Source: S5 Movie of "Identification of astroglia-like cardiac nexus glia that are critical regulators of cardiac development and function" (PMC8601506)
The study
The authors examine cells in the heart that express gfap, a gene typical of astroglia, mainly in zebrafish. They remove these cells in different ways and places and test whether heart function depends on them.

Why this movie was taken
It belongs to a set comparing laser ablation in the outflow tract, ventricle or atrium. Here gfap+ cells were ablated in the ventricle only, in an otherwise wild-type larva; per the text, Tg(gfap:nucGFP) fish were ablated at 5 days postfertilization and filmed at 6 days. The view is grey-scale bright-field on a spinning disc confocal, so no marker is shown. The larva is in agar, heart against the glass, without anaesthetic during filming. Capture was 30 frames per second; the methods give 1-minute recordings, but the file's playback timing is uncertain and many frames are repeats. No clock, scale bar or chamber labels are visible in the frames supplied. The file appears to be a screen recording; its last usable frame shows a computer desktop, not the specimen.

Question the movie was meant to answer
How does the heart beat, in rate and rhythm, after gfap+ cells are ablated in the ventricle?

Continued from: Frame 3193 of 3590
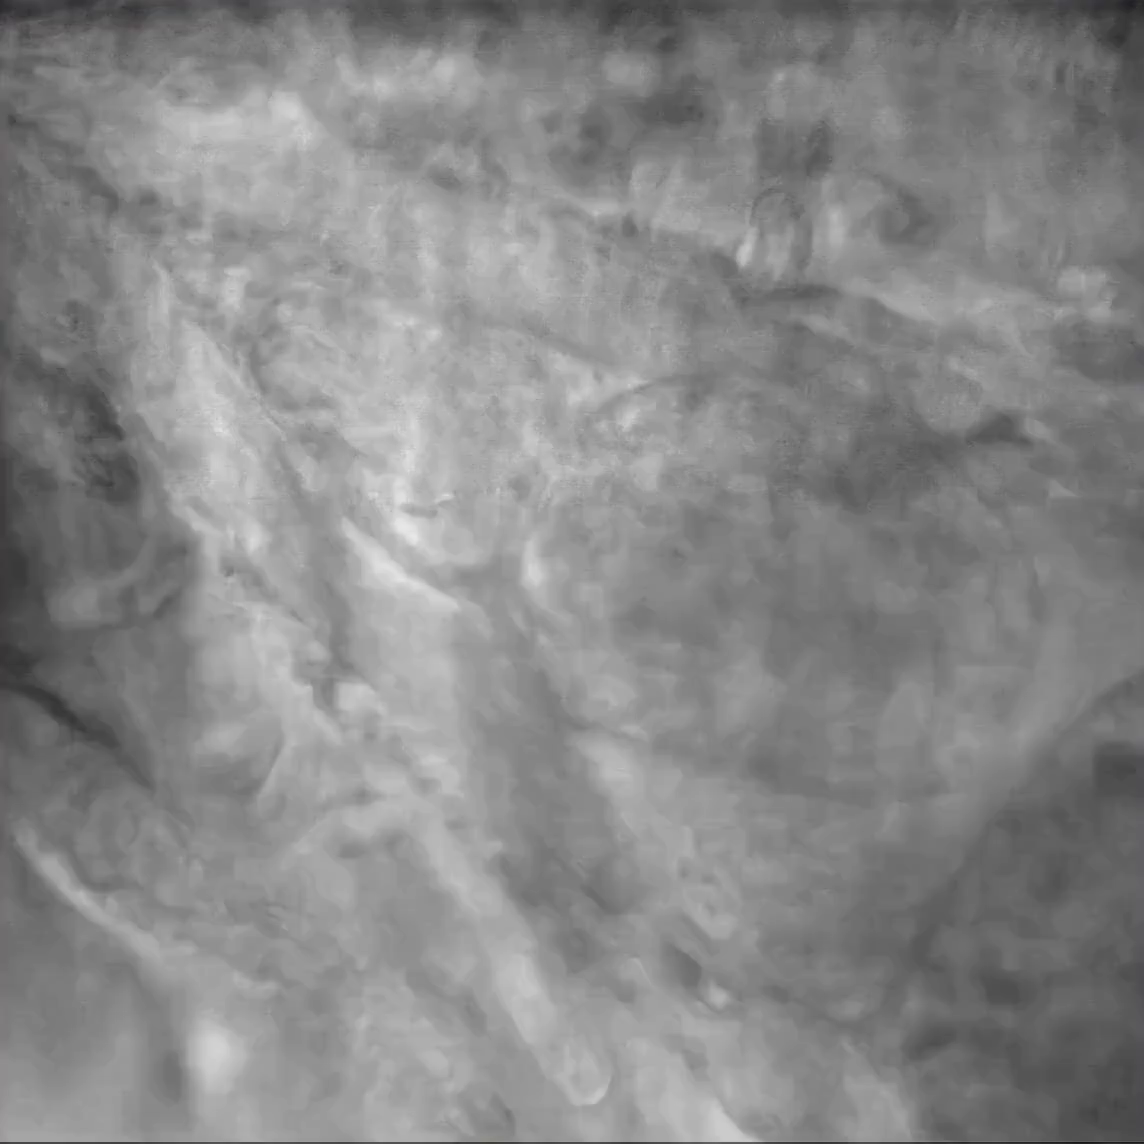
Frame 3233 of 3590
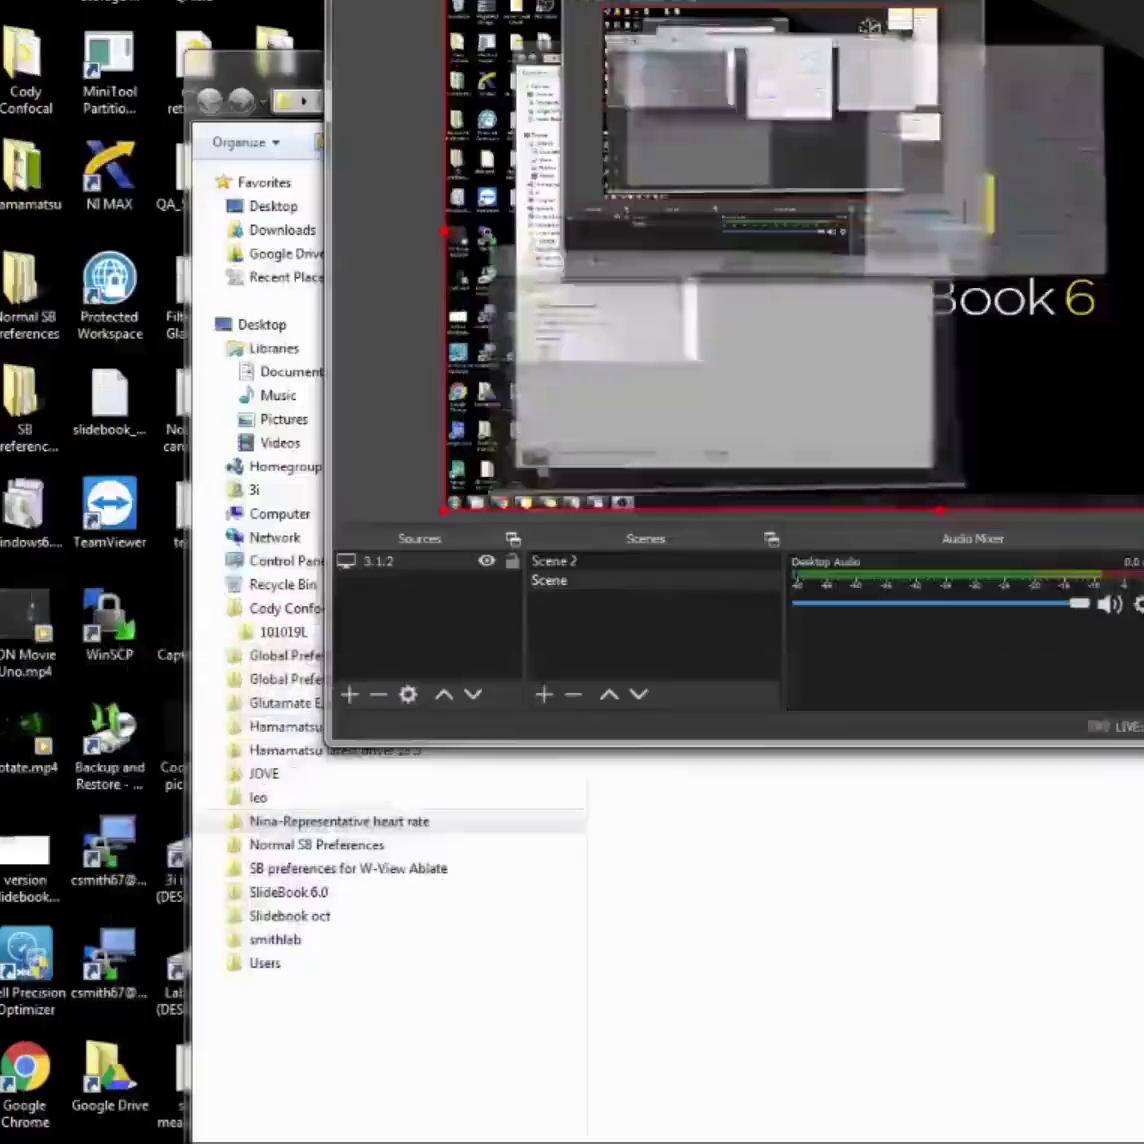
The heart leaves view here, so this interval says nothing more about its beating. The last full view shows the ventricle round and filled. Then only the upper part of a still image of the tissue remains, with most of the heart covered, and a computer desktop replaces it. The recording was closed, and no stop of the heart was seen.

The lasting evidence is about 158 beats, one per 20 file frames, a day after ventricular gfap+ cells were targeted. The interval shortens only slightly, from about 20.3 frames in the first third to about 20.0 near the end, and no clear pause was found. Atrium, ventricle and bulbus keep their sequence, so the pacemaker and the conduction that couples the chambers still work. From other work, pacemaker cells lie in a ring at the junction of the sinus venosus and atrium (PMC3473062), away from the targeted chamber.

If the whole file plays in one minute, the rate is close to 180 beats per minute. Whether that differs from untreated larvae needs many animals and a reliable clock.

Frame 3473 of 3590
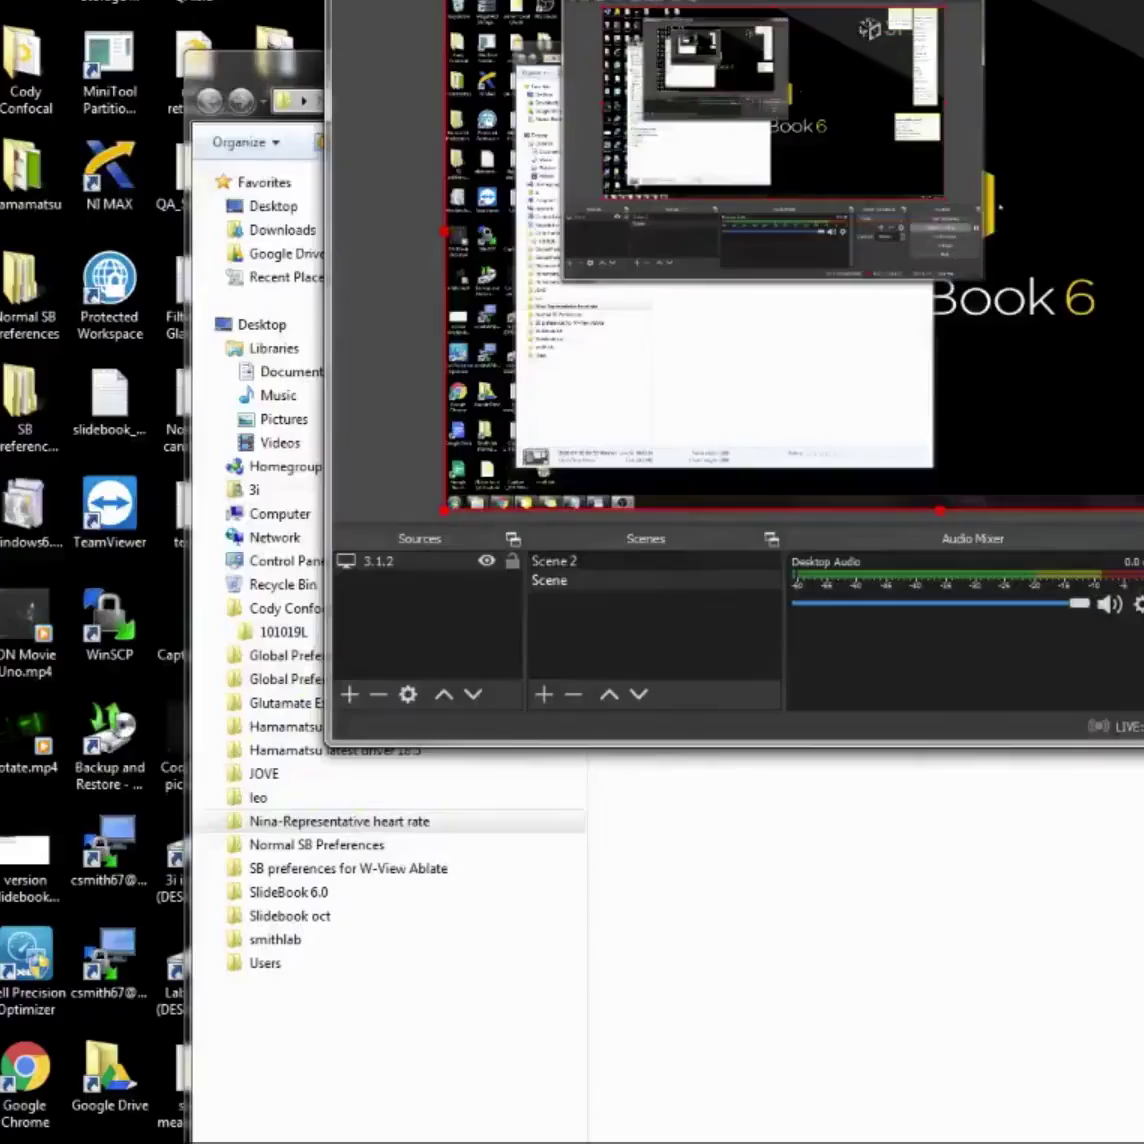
The heart is out of view throughout this interval, with only a computer desktop in its place, so nothing new can be learned about its beating. Its activity after the view closed is unknown.

The conclusion about rhythm also has a limit. A steady beat over about 158 cycles, with atrium, ventricle and bulbus in order, shows that excitation regularly reached both chambers a day after ventricular gfap+ cells were targeted, and it argues against frequent pauses. A single dropped beat could still be hidden by a held frame or by a blur from jaw movement, and small differences between successive beats are below what this recording resolves. A modest change in mean rate, or in the delay at the atrioventricular canal, cannot be judged without untreated larvae timed in the same way.

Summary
The larval heart pumps by contracting its atrium and ventricle in turn. From other work, pacemaker cells at the venous inlet start each beat (PMC3473062), conduction is delayed at the atrioventricular canal (PMC8558220), and an elastic, non-contractile bulbus arteriosus receives the ejected blood in fish (PMC8596013). Here the heart beats from frame 1 to about frame 3195, one day after ventricular gfap+ cells were targeted.

The broad, thick-walled chamber is probably the ventricle. The region below it, dark with blood while the ventricle is contracted, is probably the atrium, and the central cup with its small upper structure is probably the bulbus. A wild-type larva filmed in the same view has the same layout, with a plainly blood-filled atrium. In each beat the atrium empties as the ventricle rounds up. The ventricle then shrinks, leaving a pale pericardial crescent at its far border. The bulbus swells and then drains while the atrium refills. Frames 577–601, 905–953 and 2601–2617 show this well.

Neighbouring tissue makes separate brief excursions, probably jaw or gill movements, and its resting position shifts between about frames 600 and 1050. The specimen is replaced by a desktop by frame 3233.

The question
After ventricular ablation the heart beats regularly. One beat takes about 20.1 file frames, giving about 158 beats in view. The interval drifts only from about 20.3 to 20.0 frames, and no clear pause was found. If the 3,590-frame file plays in the one minute given in the methods, the rate is close to 180 beats per minute; no clock confirms this. Atrium, ventricle and bulbus keep their order, so coupling persists.

Similar states 13–16 or 24 frames apart in sparse views are different stages of beats, and samples about 20 frames apart catch one stage repeatedly; neither shows irregularity. A single dropped beat or small beat-to-beat differences could be missed. No marker confirms ablation, and each condition in the set is represented by one larva with uncertain playback, so this movie alone cannot say whether the rate has changed.

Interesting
1. Neighbouring tissue jerks toward the heart at every stage of the beat with no preferred phase, as in frames 583 and 949. Jaw or gill movement probably runs on its own rhythm. I am fairly confident of independence, less so of the cause. Wide-field tracking and brief neuromuscular block would test this.

2. The cup and its upper structure are fullest just after the ventricle empties and then shrink over much of the rest of the beat, as an elastic bulbus storing ejected blood would. Confidence is moderate, since jaw movement can shift focus. Fast volumetric imaging with smooth-muscle and blood-cell markers would tell.

3. The beat shortens very slightly over the recording, by one to two percent. It could be recovery from handling, warming or changing autonomic tone, or uneven playback. Confidence is low. Timed recordings at constant temperature in ablated and untreated larvae would separate these.

